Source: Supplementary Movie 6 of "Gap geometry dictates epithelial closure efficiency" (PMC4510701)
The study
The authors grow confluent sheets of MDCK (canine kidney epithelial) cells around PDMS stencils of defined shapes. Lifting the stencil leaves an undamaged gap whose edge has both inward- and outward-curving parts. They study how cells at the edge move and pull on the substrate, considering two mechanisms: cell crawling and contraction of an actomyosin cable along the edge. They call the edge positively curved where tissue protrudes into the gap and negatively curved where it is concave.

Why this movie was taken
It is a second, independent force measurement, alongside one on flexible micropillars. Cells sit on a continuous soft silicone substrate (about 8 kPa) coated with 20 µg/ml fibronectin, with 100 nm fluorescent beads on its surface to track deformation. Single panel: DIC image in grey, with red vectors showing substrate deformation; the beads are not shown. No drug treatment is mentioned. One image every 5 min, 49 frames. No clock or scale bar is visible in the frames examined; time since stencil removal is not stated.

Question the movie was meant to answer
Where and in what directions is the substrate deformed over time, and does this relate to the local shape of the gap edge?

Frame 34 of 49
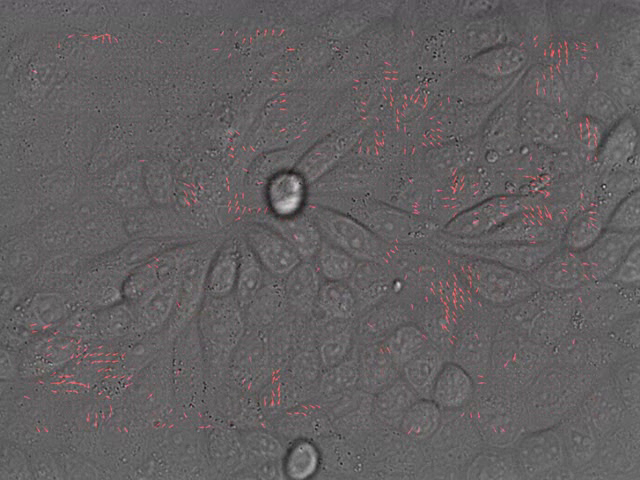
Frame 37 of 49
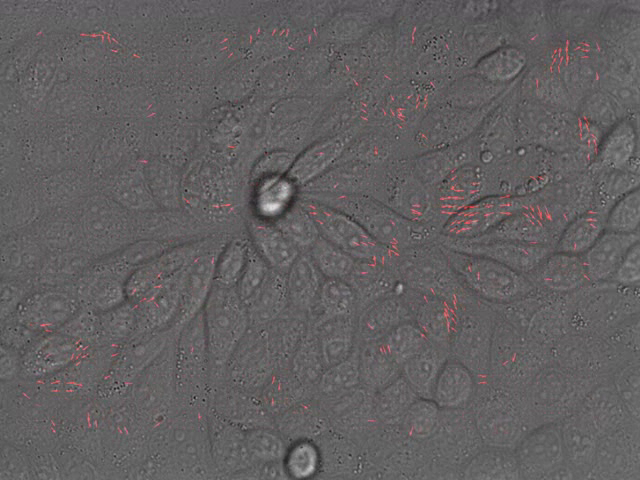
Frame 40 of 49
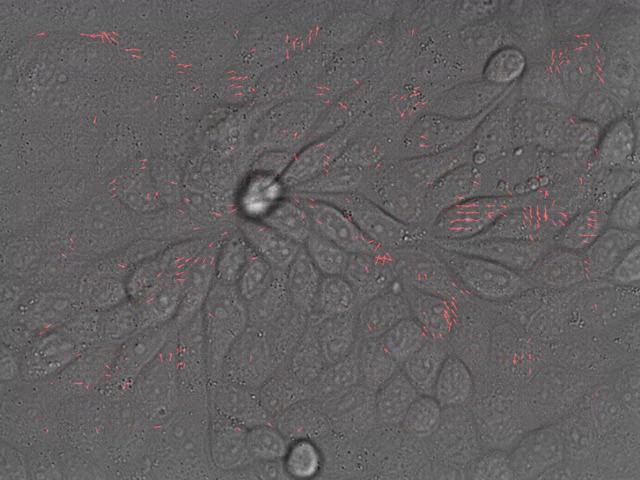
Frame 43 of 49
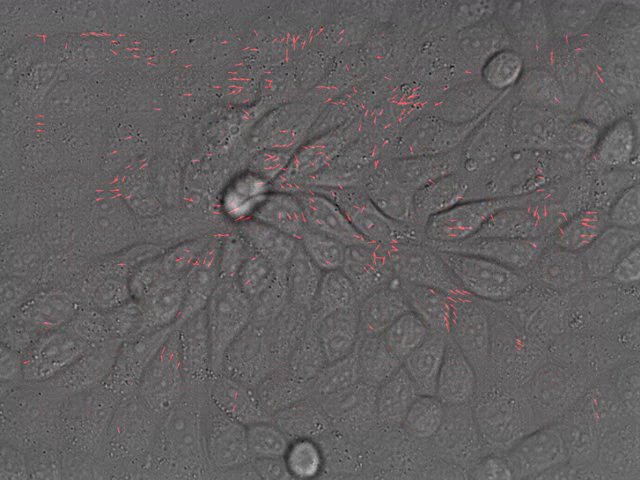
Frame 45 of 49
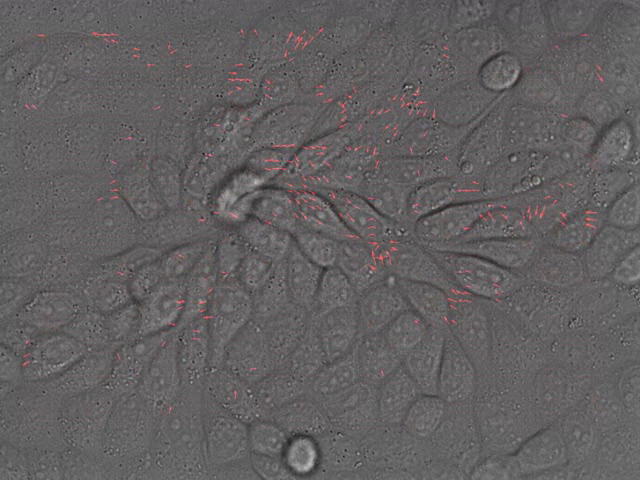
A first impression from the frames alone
Neighbours wrap and override the rounded cell long before its dome disappears, as in burial or entosis-like engulfment. Frames: a thin curved contour appears beside the dome's upper, gap-facing side around closure (33-35) and closes up against it by 36-39. From about 37 the dark borders of the tapered neighbours cross the dome's outline. By 45-49 a nucleated neighbour and a V-shaped border occupy most of its place, with a bright remnant tucked beneath or between them. The notes date cover-over to about frame 45, but wrapping seems to start about an hour earlier. Known: extruded epithelial cells are usually pushed apically by a basal collar, whereas entosis involves a rounded cell entering a neighbour through adherens junctions and its own actomyosin tension. Inference: here neighbours may move over a rounded cell and bury or engulf it, so a converging closure rosette could force cell-in-cell invasion or basal burial. Ordinary apical extrusion, death in place or a focus change remains possible.

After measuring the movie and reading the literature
Rounded cell overlapped by neighbours, dims, then collapses
In one movie, a rounded cell carried to the point where a gap in a cell sheet closes overlaps its neighbours for about 50 minutes while it widens and dims, then loses most of its visible outline within ten minutes; whether it was shed, flattened or buried cannot be seen in a single focal plane.

What cannot be settled comes first: which cell lies on top, and whether the rounded cell is dead, cannot be tested in one transmitted-light plane. Everything below concerns 1 cell in 1 movie.

The cell sits at the gap edge, round from the first frame, and stays so for about 44 frames (roughly 215 minutes) while it travels to the closure point. That is too long for ordinary mitotic rounding (established knowledge) and suggests an extruded, dying or poorly attached cell (inference).

The overlap the first reader saw is real. One neighbour border enters the cell's image at about frames 34-35, a second from 40-41. Overlap thus starts about 50 minutes before the main loss. The second border's tip nears its final position by frames 43-44 (approximate). The 'closing' contour, however, does not move: it stays at x = 245-252 pixels while the cell's edge slides from 267 to 242.

The disappearance has two phases. Over frames 36-44 the cell widens at a loose threshold (2,343 to 2,928 pixels) and dims (upper brightness 69 to 55); at a strict threshold its area already shrinks (1,766 to 707). Then, over 44-46, most of the outline goes: 2,396 to 1,029 pixels at the default threshold. Drift, focus and local sharpness do not change, another rounded cell keeps its contrast, and frame 45 is not a blend. Afterwards a bright remnant lies above a V-shaped border, and no round inclusion is visible in a neighbour.

I favour a cell on top of the sheet, undercut by neighbours, then collapsed or shed (about 45%). The early widening and dimming speak against pure shedding and raise flattening into the sheet to about 30%. Burial or engulfment stays at about 15%: the gradual dimming fits it, while the stationary contour and lack of an inclusion do not. In Movie 2 an edge line crosses 1 rounded cell that remains intact, so crossing lines alone do not show burial. None of the 5 other movies opened shows a comparable event.

The source paper uses Movie 6 only for traction patterns, and no figure viewed shows this event. Neighbours sealing beneath a leaving MDCK cell is established (PMC7810754). Entosis is a weak match: detached interphase 16HBE cells barely entered adherent hosts, and adherent entosis was mitosis-linked (PMC5505699). What remains new is only the site, in a single case. Z-stacks with a membrane label and a death marker would decide.

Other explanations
1. Flattening or respreading into the sheet (about 30%). For: widening at the loose threshold and dimming over frames 36-44, then a broad faint outline in 45. Against: abrupt final loss, and no new spread cell with a nucleus is seen in its place.
2. Burial, phagocytosis or entosis-like entry (about 15%). For: borders overlap the dome for about 50 min, it dims gradually as they advance, and the remnant ends between neighbours. Against: the contour is stationary; no vacuole or inclusion is visible; most signal goes in 10 min. Detached interphase 16HBE cells barely penetrated adherent hosts and the adherent entosis in that study was mitosis-linked (PMC5505699), but that is another cell line.
3. Lysis in place, without prior extrusion (about 7%). Fits the final loss and remnant; not testable here.
4. Focus, blend or display artefact (about 3%). Tested and not supported.

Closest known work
PMC7810754 (opened), nearest: MDCK neighbours send basal lamellipodia beneath a dying cell, seal the base, then close apically. Same: cell line, neighbours taking the place of a leaving cell. Differs: dense sheet, confocal with actin label, no gap closure point. What would be left as new is only the site (a closure vertex) and the cell's long-rounded state, from one cell.
PMC5505699 (opened): mitosis-linked entosis in adherent 16HBE; detached interphase cells barely enter adherent hosts. Bears directly on the first reader's idea.
PMC8496789 (search opening only): rounded zebrafish epidermal cells reintegrate; bears on rival 1.
PMC13522565 (search opening only): zebrafish epithelia clear apoptotic cells basally; bears on rival 2.
PMC6695441 (search opening only): phagocytosis by normal tissue cell lines; bears on rival 2.
Six searches found no paper on disposal of a rounded cell at a gap closure point; the search covers titles and abstracts of open papers only.

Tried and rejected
Frame 45 as a blend: rejected with a synthetic positive control (R2 0.86 against 0.47). Drift or refocus: rejected. Contour closing in by its own movement: rejected. My own first reading, that the dome stays unchanged and then vanishes: narrowed, because two other thresholds and the brightness percentile show widening and dimming from about frame 37. Ridge strength as an onset marker: weak. Automatic tip tracking: usable only at the strictest threshold. Dome areas in a check sometimes include attached borders, so checks are quoted. Repeats sought in Movies 1, 2, 5, 8 and 9: none.

